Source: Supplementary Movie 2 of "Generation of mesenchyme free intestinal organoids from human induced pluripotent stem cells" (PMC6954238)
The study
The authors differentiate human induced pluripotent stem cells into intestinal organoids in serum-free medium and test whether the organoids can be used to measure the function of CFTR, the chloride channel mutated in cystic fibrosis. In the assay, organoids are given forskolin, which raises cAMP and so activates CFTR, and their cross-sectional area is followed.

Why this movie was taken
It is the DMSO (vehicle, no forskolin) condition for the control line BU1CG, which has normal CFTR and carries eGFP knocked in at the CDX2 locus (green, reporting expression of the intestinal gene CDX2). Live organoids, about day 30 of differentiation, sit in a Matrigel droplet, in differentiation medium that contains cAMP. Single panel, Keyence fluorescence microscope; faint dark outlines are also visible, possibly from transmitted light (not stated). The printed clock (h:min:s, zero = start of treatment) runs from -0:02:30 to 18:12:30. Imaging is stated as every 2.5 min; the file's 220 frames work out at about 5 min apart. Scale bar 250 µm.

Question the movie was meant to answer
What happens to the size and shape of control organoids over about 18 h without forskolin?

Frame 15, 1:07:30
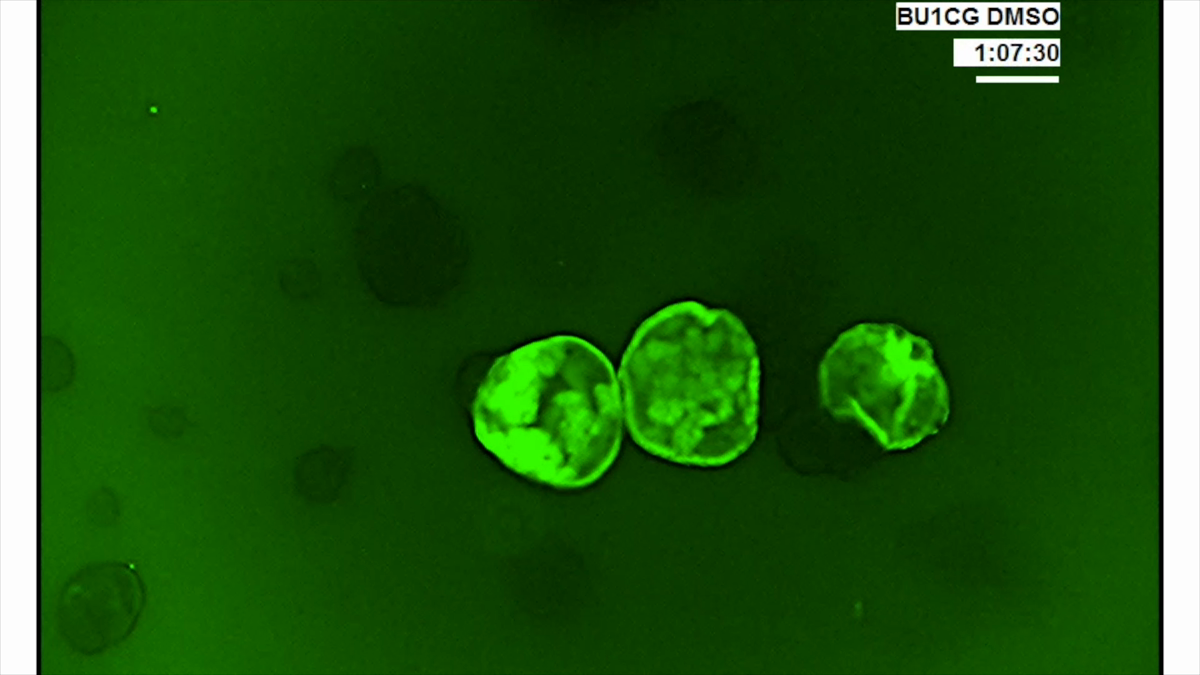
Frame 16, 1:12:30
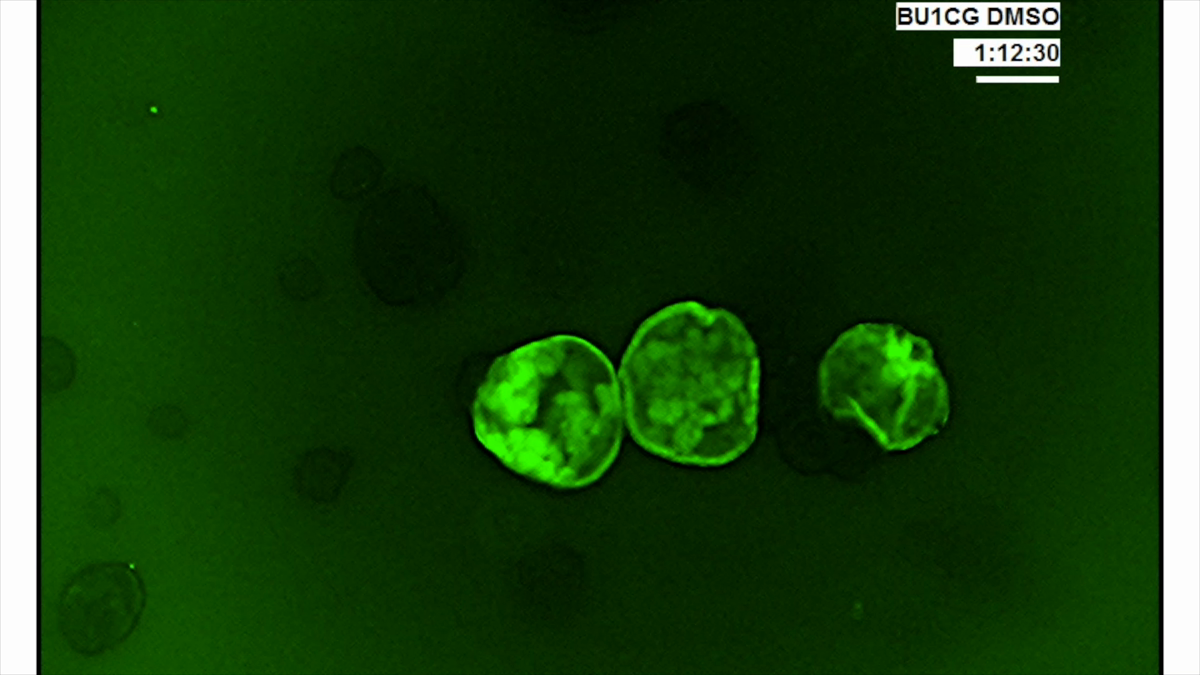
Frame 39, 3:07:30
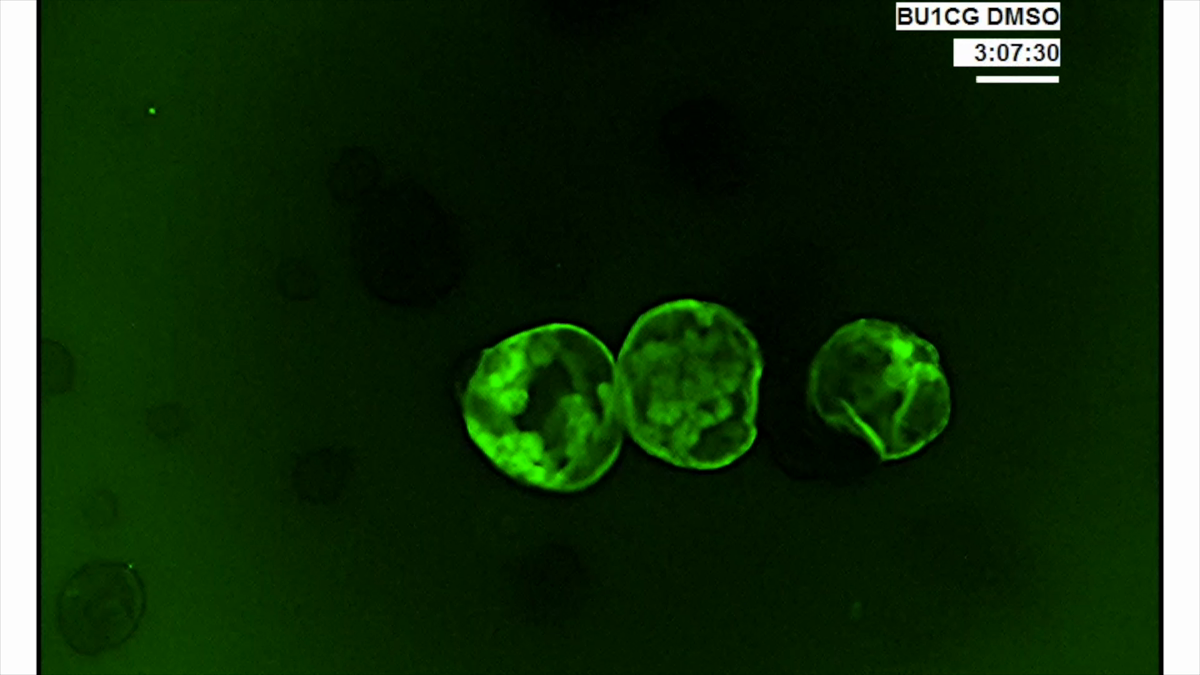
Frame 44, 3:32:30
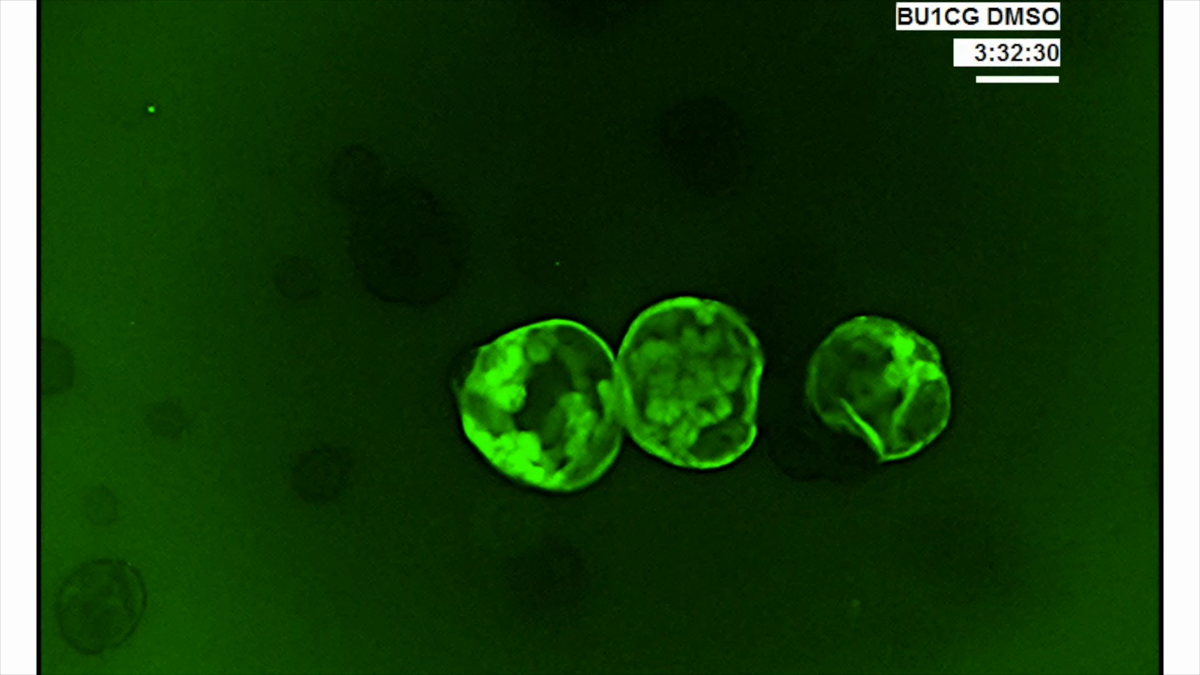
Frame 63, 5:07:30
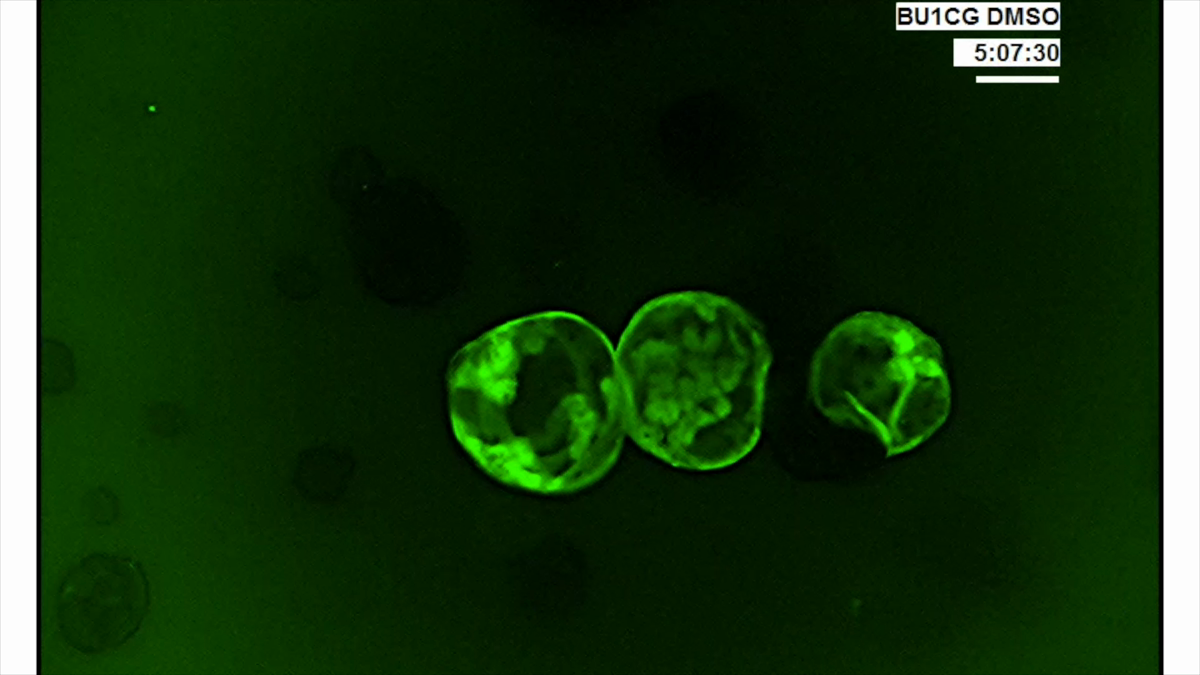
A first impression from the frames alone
A wall notch heals on the outside but leaves a knob inside the lumen. Frames: a small inward notch deepens between about 0:27 and 3:07. The outer contour then becomes smooth, while a rounded eGFP-positive knob stays just inside the same stretch of wall to the end, with a widening dark gap to the outer wall. Notes 1 and 3 record the notch and its smoothing but not the knob. Inference: an infold may have closed at its neck, or cells may have been squeezed inward as the sheet buckled, leaving tissue in the lumen when the wall stretched. If this recurs, it would give an origin for the large lobed mass already in this lumen.

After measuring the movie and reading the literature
A wall bump persists while the organoid outline smooths
In one swelling human gut organoid a small kink vanishes from the outline while the bump beneath it stays inside the wall to the end of an 18-hour movie, probably because another level of the wall bulges past it in the flat image, which could not be tested without depth.

The test that would decide this case, depth, cannot be run: the movies show one flat image per time point. What follows concerns one knob in one of the three bright organoids here, and one similar knob in another movie.

The middle organoid has a small kink at its upper pole, and an eGFP-positive knob later sits inside that stretch of wall. Both are real. The kink is present in the first frame, is deepest at about 0:42 (4.1 px, ~13 µm), and is almost gone from the outline by 3:00, earlier than first written. The spur beneath it lengthens relative to the outline and persists as a rounded knob to the end, tracked at correlation 0.98 or better.

The "healing" is probably largely a matter of viewpoint. An outline is the furthest reach of the wall at any depth. In the notch column a second, dimmer edge appears and slides outward past the spur. The space between is not open lumen: 40 grey levels at frame 217, against 9 for lumen and 70 for wall. A grey layer also lies beside the knob; I infer that it is wall at another depth. In the right-hand organoid a crease that was the outline seems to become an internal line in the same way, by eye only.

Some measurements go against this. The knob moves outward 27 px, while the layer's inner edge moves 48, 30 and 54 px at three positions beside it, and the layer thickens clearly at only one. The knob thus comes to stand further out from its surroundings, which leaves room for true infolding, thickening or a sealed pocket.

The proposal that such knobs give rise to the lobed luminal mass finds no support. The knob stays at the wall, moves away from that mass, and does not detach in 18 h, while the mass itself stays still.

In the MOESM3 file one organoid shrinks from 15,687 to 10,709 px, crumples, and reinflates to 22,739 px by frame 157. One fold remains as a knob on the inner wall, with weak tracking through the crumpled phase. Other concavities in both organoids flatten with no visible knob, so retention is not the rule.

In the parts I read, the paper reports area and lumen fraction, not folds; reviewers noticed shrinking, growing and DMSO swelling. That epithelial shape can survive inflation is known for mouse crypts (PMC11999871), the nearest paper I opened. PMC8419000, likely closer, could not be opened. I judge this a modest new case of a known kind, with its cause untested.

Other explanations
1. Local thickening, multilayering or cells squeezed inward but still attached (about 22%). For: the knob is rounded, about as bright as the outer wall, and protrudes more with time. Against: it begins as a bend of the whole wall with an outer notch. Test needed: nuclear or membrane label; cannot be run.
2. Infold sealed at its neck at the same depth (about 18%). For: the notch goes, the knob stays and lags its neighbours. Against: no neck closure is resolved, and the outer edge over the knob belongs to a layer also present beside it. Test needed: z-stack with basal marker; cannot be run.
3. Pure focus or rotation artefact with no lasting structure (about 3%). Against: continuous tracking at correlation of at least 0.98, and luminal lobe still to 1 px.
4. Tissue shed into the lumen that seeds the lobed mass (about 2%). Against: no detachment seen in 1 of 1 knob over 18 h, and it moves 27 px away from the mass.

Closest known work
Nearest opened: PMC11999871 (passages). Mouse intestinal organoids: budded crypts stay budded when the lumen is inflated. Same: epithelial shape depends on history and can survive inflation. Differs: outward crypt buds, not an inward ridge in iPSC-derived cysts. Left as new: only this geometry, in one organoid here and one in MOESM3, mechanism untested.
PMC12807866 (opened, passages): pancreatic organoids; forskolin inflates lumens without making complex ones spherical. Same: structure survives inflation. Differs: branched lumen networks, no notch-to-knob event.
PMC12164025 (not opened; abstract opening): commentary on the same bistability.
PMC8419000, Tallapragada et al. 2021, inflation-collapse in intestinal organoids (could not be opened; known only from reference lists): a likely close relative, unread, so novelty may be lower still.
PMC8460836 (not opened; abstract): MDCK lumens with apical faces bowed inward.

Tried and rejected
- Stage drift or rotation: fixed speck wanders ~4 px, luminal lobe 1 px; rejected as the cause.
- Display scaling or bleaching: intensities fall, so gap, lumen, wall and knob were compared within each frame.
- My first claim that the knob moves exactly with the band's inner edge: dropped; it holds at 1 of 3 positions.
- The convex-hull notch measure picks up other parts of the arc after about frame 70 (x about 750), so it is used only for frames 1-37.
- An automatic tip-edge measure failed at frames 165 and 180; template tracking replaced it.
- A band-thickness script crashed and was rerun.
- MOESM3: knob tracking drops to correlation 0.68-0.70 at frames 40-52 when the wall is crumpled, so continuity there rests partly on eye; inner-edge values there failed and are unused. Area segmentation fails after frame 157; later values discarded.

